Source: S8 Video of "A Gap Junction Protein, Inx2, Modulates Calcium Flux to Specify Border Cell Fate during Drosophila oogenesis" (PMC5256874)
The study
The authors alter the gap junction protein Innexin 2 in the somatic follicle cells that surround the germ line cells in Drosophila egg chambers, and test what this does to border cell specification, signalling, endocytosis and calcium.

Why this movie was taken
It is the drug-treated half of a pair. The same egg chamber was filmed just after 125 µM carbenoxolone, a gap junction channel blocker, was added to the live imaging medium (S7 Video, the control), and again after 20 min of incubation (this movie). Genotype c306-Gal4; UAS-GCaMP6: the driver is strongly expressed in anterior follicle cells, and the calcium sensor GCaMP6 (green) is brighter when free calcium rises. Left panel: Nomarski (transmitted light) image with green overlaid; right panel: green alone. Confocal imaging, frames about 5 s apart; the printed clock runs from 0 to 215 s within this recording. Scale bar 20 µm.

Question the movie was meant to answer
What does the calcium signal in the follicle cells do over time, and where, after incubation with the channel blocker?

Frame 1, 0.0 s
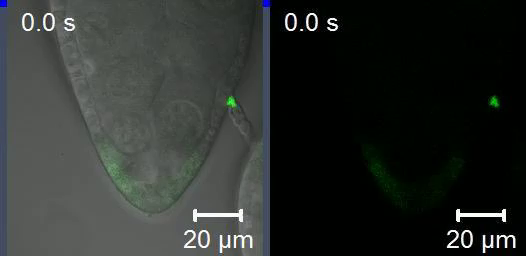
This is a Drosophila egg chamber, in which germ line nurse cells, two with large round nuclei visible, are wrapped in a single layer of somatic follicle cells. The nurse cells and the c306-driven GCaMP6 mark the tapered tip as the anterior end, where the border cells are specified. Follicle cells are normally coupled by innexin gap junctions, which pass ions and small messengers such as IP3. In other epithelia, such coupling lets a calcium rise in one cell, released from the ER, spread to its neighbours. Carbenoxolone blocks these channels, so after 20 min the experiment asks whether calcium events still arise, spread or stay confined. The drug is not perfectly specific, and GCaMP6 brightness also depends on expression level, so changes over time will be more informative than brightness alone.

At the start, the anterior follicle cells show only dim GCaMP6 around the tip, but not evenly: the flank facing away from the neighbouring chamber is about one and a half times as bright as the other flank. That could be a slightly raised calcium level, more sensor, or more of that flank in focus. One small spot beside the opposite flank, at the end of a thin strand of cells leading toward a neighbouring chamber, is far brighter. It may be a stalk cell, although stalks join chambers at their poles and this strand meets the side, so it could be a displaced stalk or other attached tissue. High calcium there could mean signalling or damage; a single frame cannot say which.

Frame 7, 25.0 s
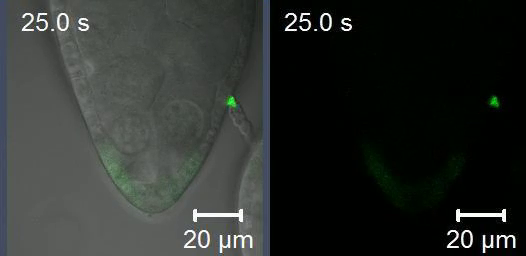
The anterior follicle cells do not fire in these 25 s: no cell flashes and no wave crosses the layer. The brighter flank, away from the strand, loses roughly a tenth of its GCaMP6 signal, while the other flank loses only a few per cent. Bleaching should take a similar fraction from both, so this flank may be settling from slightly raised calcium, although a slight change in focus is also possible. Silence this short cannot yet be credited to carbenoxolone, because spontaneous calcium events in other epithelia can be minutes apart.

The cell at the end of the strand stays bright throughout. A steady 25 s does not exclude a long calcium event: in the companion recording of this chamber just after drug addition, flank cells hold high calcium for about 50 s before it decays. Sustained overload, as in a damaged cell, fits equally well. High sensor expression alone is less likely, since the same site was only faintly bright in that earlier recording, though in a somewhat different focal plane. The next cells along the strand show no comparable signal and gain none, so no spread is visible, but they may carry too little sensor to report it.

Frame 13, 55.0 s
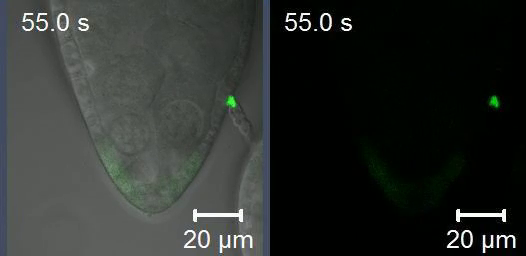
The anterior follicle cells still produce no flash and no wave through 55 s, but their baseline is not fixed. The flank away from the strand has lost about a quarter of its opening GCaMP6 signal, against less than a tenth in the other flank. That unequal decline suits a small residual calcium elevation being pumped back down better than bleaching alone, although a slow focus change could mimic it.

The form of this silence matters. If carbenoxolone stopped only the spread between cells, single cells might still fire, giving isolated flashes, yet none appears. Starting an event may therefore also need coupling or open hemichannels, or the drug may act off target: in endothelium it suppresses IP3-evoked calcium release itself (PMC9328419). Events may also simply be rarer than this window. The chamber keeps its shape, and the nurse cell nuclei keep their round outlines, so gross collapse of the tissue does not explain the quiet.

The cell at the end of the strand is still bright after nearly a minute and now slightly brighter, by some 15% since the start. Such a slow gain fits calcium creeping upward rather than a brief transient running down. Its neighbours still show no rise.

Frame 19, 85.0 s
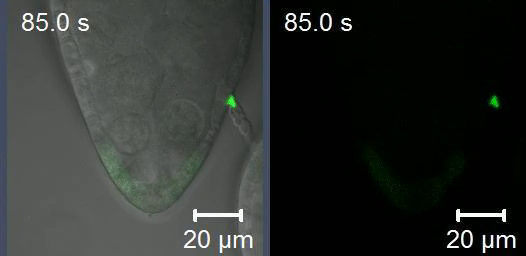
The anterior follicle cells still show no calcium event at 85 s: no cell fires alone or with its neighbours. The flank away from the strand goes on fading slowly, now more than a quarter below its opening level, while the other flank has lost about a tenth. With a frame every 5 s, a real event should have been caught. In the companion recording of this chamber just after drug addition, the same sampling catches flank events lasting from about 10 s to over a minute, some of them several times brighter than rest. This quiet therefore probably reflects few or no large events rather than missed ones, though small or very brief local releases could escape detection.

The bright cell where the strand meets the chamber is not perfectly steady. Its GCaMP6 signal reaches a broad maximum near 60 s, roughly a quarter above the start, and then eases back by 85 s. This slow swell, over tens of seconds, suggests calcium entry and clearance drifting out of balance and partly back, although the brightest part is near the display ceiling and may hide more. The cell shows that bright GCaMP6 signal is readily detected here, but not that the tip cells can still respond.

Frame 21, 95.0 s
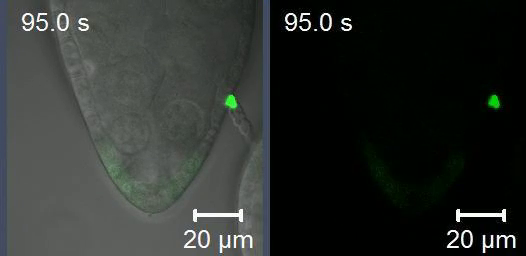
The cell where the strand meets the chamber appears to raise its calcium abruptly. Its GCaMP6 signal is patchy and little changed from 85 to 90 s, then by 95 s the total is about 1.6 times higher and the bright area has grown from roughly 10 to 16 square micrometres. A jump within 5 s is too fast for new sensor synthesis and fits release from the ER or entry across the plasma membrane. The core was already near the display ceiling, so most of the visible gain is at the rim, where a brighter cell, a swollen cell or a second cell lying against it would look alike. The surrounding tissue keeps its focus and position, so a general focal shift is unlikely, although the cell itself could have moved in depth. One bright frame cannot yet show whether this is a spike or a step.

The rise stays confined so far. The next strand cells and nearby follicle cells show no response, and the anterior follicle cells remain dim. That is what blocked coupling would predict, but low sensor levels in the neighbours, or the cell's own damage, could explain it too.

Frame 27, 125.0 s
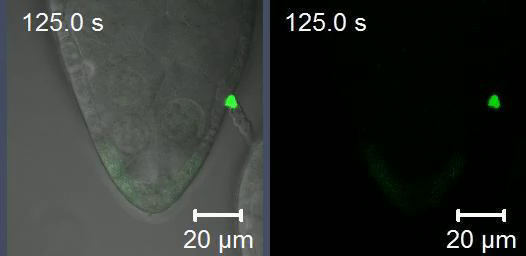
The cell where the strand meets the chamber holds its calcium high. GCaMP6 still fills its body evenly in every frame from 95 to 125 s, with no decay, so the rise looks more like a step than a single short spike. The hold alone does not reveal the calcium source: in the companion recording of this chamber just after drug addition, flank cells stayed high for longer than 30 s before decaying. Continued store release, entry across the plasma membrane or failing extrusion could each sustain it. The core of the signal lies at the display ceiling, so a partial fall could be hidden.

The rise remains confined. In other epithelia, calcium waves usually reach adjacent cells within seconds, yet no strand cell or nearby follicle cell brightens in half a minute. This strengthens the case for poor spread, provided those neighbours carry sensor and were coupled before the drug.

The anterior follicle cells show no flash or wave. The flank away from the strand has faded by about a third since the start and the other flank by a fifth, an inequality that bleaching alone would not readily produce. A residual calcium elevation settling in the brighter flank, or uneven focus, may contribute.

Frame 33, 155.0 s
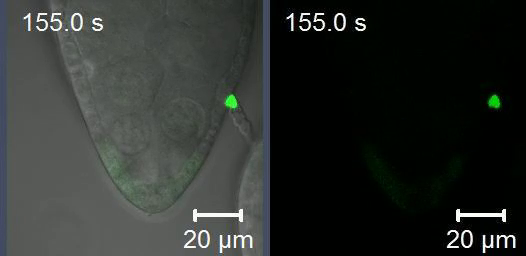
The system did not visibly change: the cell where the strand meets the chamber keeps its calcium high, and the anterior follicle cells stay at rest. The bright cell has now held its GCaMP6 signal for a full minute since the rise at 95 s. GCaMP6 itself dims within seconds once calcium falls, so slow sensor decay cannot explain the hold. The cell also keeps a sharp outline with no loss of signal. A burst cell would soon leak its soluble sensor, so the membrane is probably still largely intact, and any injury short of lysis.

Still no adjoining strand or follicle cell brightens. Carbenoxolone is not the only possible reason: in many tissues, sustained high calcium closes a cell's own gap junctions, sealing a stressed cell off from its neighbours. The tip cells have now shown no flash or wave for 155 s, which makes frequent spontaneous events unlikely but does not exclude ones spaced minutes apart.

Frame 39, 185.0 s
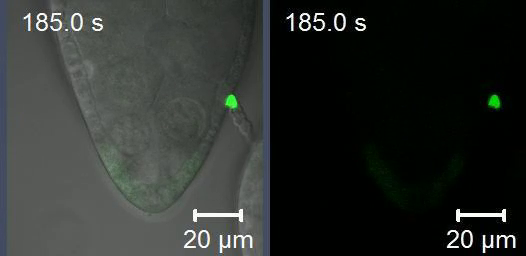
The system did not visibly change: the anterior follicle cells stay at resting calcium through 185 s, with no flash or wave, and the cell where the strand meets the chamber holds its GCaMP6 signal for a full 90 s after the rise. Its small changes in outline are no larger than frame-to-frame flicker, so it neither visibly contracts nor swells. High calcium can drive actomyosin contraction in other epithelia, but no such response shows here; the cell may be too impaired to contract, or the change too small to see.

The neighbouring strand cells still show no signal. In other work c306 is also active in stalk cells, so they may carry sensor and simply have low calcium, which would make the confinement more meaningful. Their expression is not shown here, though, and one persistently bright, possibly injured cell is weak evidence for what carbenoxolone does to the tip epithelium.

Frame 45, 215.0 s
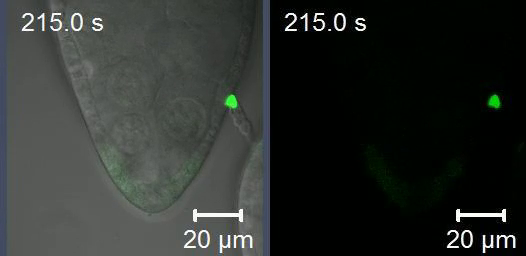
The system did not visibly change, so the recording ends with the anterior follicle cells quiet: across 215 s no single cell flashes and no wave forms. Since about 125 s the flank away from the strand has levelled off, close to the resting level it had between events in the companion recording. The cell where the strand meets the chamber has kept its signal high for two minutes since the rise at 95 s, and no adjoining cell has visibly followed. That still fits calcium overload in a stressed cell better than normal signalling.

For the tip epithelium, the silence now has a comparison. Just after drug addition, both flanks of this chamber fired repeatedly within 215 s; after 20 min neither did. Losing even isolated flashes goes beyond a simple failure of spread. Gap junction coupling may be needed to start or sustain events, perhaps by sharing IP3, but carbenoxolone can also suppress IP3-evoked release directly, as in endothelium (PMC9328419). Decline of the tissue over 20 min in culture, or a somewhat different focal plane, could contribute. Recovery after washout, or a response to a calcium-raising stimulus, would help separate these possibilities; this movie tests neither.

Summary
Somatic follicle cells enclose the nurse cells of this egg chamber. Cytosolic calcium reflects release and entry balanced against pumping, and gap junctions normally let ions and messengers such as IP3 pass between neighbours. After 20 min in carbenoxolone, the anterior follicle cells showed only dim GCaMP6 from 0 to 215 s, with no cell flash and no travelling wave. Their fading was unequal: the flank away from the strand began brightest, lost about a third of its signal by 125 s and then levelled off, while the other flank lost about a quarter over the whole recording. A small residual calcium elevation settling down, bleaching and a focus change may all contribute. One cell where a strand meets the chamber was already bright at 0 s. Its signal swelled by about a quarter near 60 s, eased back, jumped about 1.6-fold between 90 and 95 s, and stayed high to 215 s without a visible rise in adjoining cells. This probably reflects sustained calcium elevation, perhaps from stress, although its core was at the display ceiling and movement of the cell in depth remains possible. The chamber stayed intact, with its nurse cell nuclei recognisable, so gross collapse does not explain the quiet epithelium.

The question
Within this focal plane the movie answers what happens: after incubation with the blocker, the anterior follicle cells at the tip and along both flanks produce no detectable calcium flash or wave in 215 s. The only abrupt rise is in the strand-associated cell, at 95 s, without visible spread. The companion recording, made just after drug addition, gives the contrast. There, the flank away from the strand is several-fold above rest until about 50 s, decays by about 100 s and fires again from about 170 s, while the other flank fires near 60 and 110 s. Calcium activity was therefore lost between the two recordings. They cannot show that blocked gap junctions caused the loss: carbenoxolone stops calcium oscillations in wing discs (PMC5317010), but in endothelium it also inhibits IP3-evoked release directly (PMC9328419). Time in culture and a somewhat different focal plane are further possibilities. Vehicle and washout controls are needed.

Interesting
First, the strand-associated cell was only faint, though slowly brightening, just after drug addition, and is far brighter here, so expression alone is an unlikely explanation. Calcium overload or continuing entry is possible. I am fairly sure it brightened, but unsure why. A calcium-insensitive reporter, a viability dye and removal of external calcium could separate focus change, injury and entry. The strand joins the flank rather than the anterior pole, so a stalk-cell label is uncertain; lineage markers would test it.

Second, the flank away from the strand starts brightest and settles toward the level it had between events in the companion recording. It may be the damped remnant of the flank's earlier firing. Confidence in the unequal fading is moderate and in the cause low. Ratioing against co-expressed RFP in a z-stack would test it.

Third, not even isolated flashes appear. In wing discs, losing gap junction coupling blocks waves but leaves local events in place (PMC4980486), so complete silence hints that event initiation is also impaired, through lost coupling or an off-target effect on release. Confidence is low with one chamber. Longer recordings, Innexin 2 knockdown and uncaging IP3 in single cells could distinguish failed initiation from failed spread.

